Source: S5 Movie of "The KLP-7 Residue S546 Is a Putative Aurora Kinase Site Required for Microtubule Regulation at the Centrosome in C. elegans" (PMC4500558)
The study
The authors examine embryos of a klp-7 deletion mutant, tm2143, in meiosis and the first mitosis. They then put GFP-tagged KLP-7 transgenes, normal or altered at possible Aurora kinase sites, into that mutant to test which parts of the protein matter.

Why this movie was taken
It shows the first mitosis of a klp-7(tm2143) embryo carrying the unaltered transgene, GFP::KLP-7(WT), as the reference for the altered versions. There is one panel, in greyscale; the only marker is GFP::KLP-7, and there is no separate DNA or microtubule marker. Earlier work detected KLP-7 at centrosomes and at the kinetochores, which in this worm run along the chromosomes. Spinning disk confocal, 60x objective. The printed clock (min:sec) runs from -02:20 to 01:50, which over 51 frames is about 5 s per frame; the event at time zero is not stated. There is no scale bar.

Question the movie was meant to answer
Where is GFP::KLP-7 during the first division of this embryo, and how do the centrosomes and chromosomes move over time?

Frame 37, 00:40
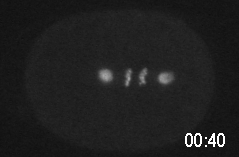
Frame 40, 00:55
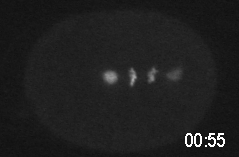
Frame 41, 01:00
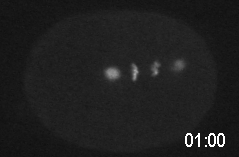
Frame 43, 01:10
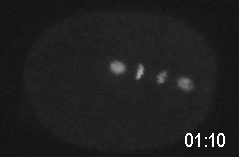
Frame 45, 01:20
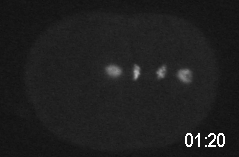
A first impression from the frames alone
The posterior sister set stays tilted about 20 degrees from perpendicular while the anterior set follows every swing. Seen: the anterior KLP-7 row stays roughly perpendicular to the spindle axis through opposite swings (01:00, 01:10, 01:25). The posterior row leans the same way throughout, by roughly 15-30 degrees by eye, even when the axis tilts the other way. Its trailing end is the one that carried the curved spur at 00:20-00:45. The notes say only that the rows turn with the spindle. Inference: one edge of the posterior set may have had weaker, fewer or merotelic attachments at separation, leaving a permanent lag. Alternatively, torque from the swinging posterior pole may be transmitted unevenly to its chromatids. It is unexpected that sister sets from one plate respond so differently.

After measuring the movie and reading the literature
Posterior chromosome row leans but still follows swings
In one dividing worm embryo the rear set of chromosomes sits about 15 degrees off square to the spindle, yet it turns with every large swing of the spindle, and sister sets are also out of parallel in the paper's two other mitosis movies.

What cannot be tested comes first. This is one embryo, one channel and probably one optical plane, so attachment, torque and depth are untested, and one test partly went against my reading.

After the chromosomes of the first worm division split, the sister sets move towards the centrosomes as short rows. The first reader saw the posterior row lean one way while the anterior row followed every swing, and suspected a faulty edge or uneven torque.

The lean is real in this embryo. The posterior row leans the same way in 15 of 15 frames (37-51) and more than the anterior in 15 of 15, but by 15 degrees or more in only 9 of 15. The mean is 15.4 degrees against 3.4. Other estimators give 17 or about 10.

The contrast between the sets is weak. In steps where the spindle turned at least 5 degrees, both rows turned the same way in 8 of 8, by 0.85 and 0.83 of the turn. Regression gives 0.95 and 0.80, a difference of 0.15 +/- 0.13 (p 0.27). Against me, the posterior slope is below 1 at two of three thresholds (p 0.03), and its tilt correlates with axis velocity (r -0.70, anterior 0.08). A small posterior lag is therefore possible, but a lag does not give a lean of constant sign through opposite swings.

The lean also develops. Both rows start near 10 degrees, from a plate 7-10 degrees off square at the split. The anterior row straightens and the posterior drifts to about 18. The posterior row is kinked: its upper half leans 17-28 degrees, its lower half is near square. The lower end, hooked at separation, is up to 2.4 pixels further from its pole at frames 40-41, under one pixel by frames 48-51. I saw no stretched signal of the kind used to infer merotely in PMC6303103.

Rows are non-parallel in 2 of 2 other mitosis movies: wild type 11 degrees, klp-7 mutant 23 degrees with opposite sign. A larger posterior tilt appears in 1 of 2, and a posterior set that follows less in 0 of 2. Those plates were nearly square, so obliquity is not a general cause.

The paper does not mention or plot row angle; Fig 2C shows early stills only, and Figs 3, 6, 7, S1, S6 and S7 add none. My conclusion, about 0.55 likely, is a kinked row turning with the spindle: real here, minor, and probably ordinary.

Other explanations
1. Focal slice through a row turned in depth. For: the Methods give no z-stack for 5-s mitotic imaging; posterior centrosome peak drops from 108 to 46 at frame 40; tilt correlates with that peak (rho 0.59, p 0.02), though both drift with time. Against: no correlation with row peak (rho 0.11); lean unchanged without frames 40-41. About 0.2.
2. Uneven torque or lag from posterior rocking. For: posterior slope 0.80, p 0.03 against 1, and tilt-velocity r -0.70. Against: a constant-sign 15 deg offset through opposite swings is not a lag; posterior-anterior slope difference is not significant (p 0.19-0.75); S3 and S4 show the reverse, the anterior following less (differences 0.32-0.34 and 0.27, p 0.002-0.04). About 0.12 as a contributor.
3. Weak or merotelic attachment at the lower edge (first reader). For: hooked lower end at frames 33-38, up to 2.4 px further from its pole at frames 40-41. Against: I saw no stretched or lagging KLP-7 signal; the end difference mostly closes; the lower half ends near square. No DNA or microtubule marker, so untested. About 0.1.
4. Noise or thresholding: does not explain the mean lean, though its size is method-dependent (about 10-17 deg). Under 0.03.
5. Row displaced from the pole axis: explains about 3 of 15 deg.

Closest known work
Nearest opened: PMC6303103 (passages): in the worm zygote bent metaphase kinetochores and stretched anaphase kinetochores are read as merotelic attachment after BUB-1 loss. Same: shape of holocentric kinetochore rows. Differs: perturbed embryos with overt stretches; no row-to-axis tilt in the passages read.
PMC12621997 (opened, passages): anterior and posterior chromosome sets move differently relative to their poles, depending on polarity and KLP-7. Same: inequality of sister sets. Differs: displacement, not angle.
PMC10634869 (opened, passages): midzone mechanics; no row tilt found.
PMC5437269 (not opened, listing): chromosome-to-centrosome linkage; background only.
Left as new: only the measured row angles in three embryos.

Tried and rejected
Noise and threshold (three thresholds, projection estimator, synthetic rows: lean survives, size varies). Defocused frames 40-41 removed: lean survives. Own-pole reference line: -12.6 deg. Slope difference between rows over five frame or threshold subsets: not significant (p 0.19-0.75), always in the first reader's direction. Lag test: came out against simple rigid turning (posterior r -0.70), but axis error is shared and S3 does not show it. S4 does show strong negative tilt-velocity correlations on both rows (-0.80, -0.90). Focus proxies: inconclusive. Not runnable: z-position, attachment, gpr-1/2 RNAi comparison, further embryos of this transgene. Meiotic movies S1-S2 not opened (no centrosomal spindle).

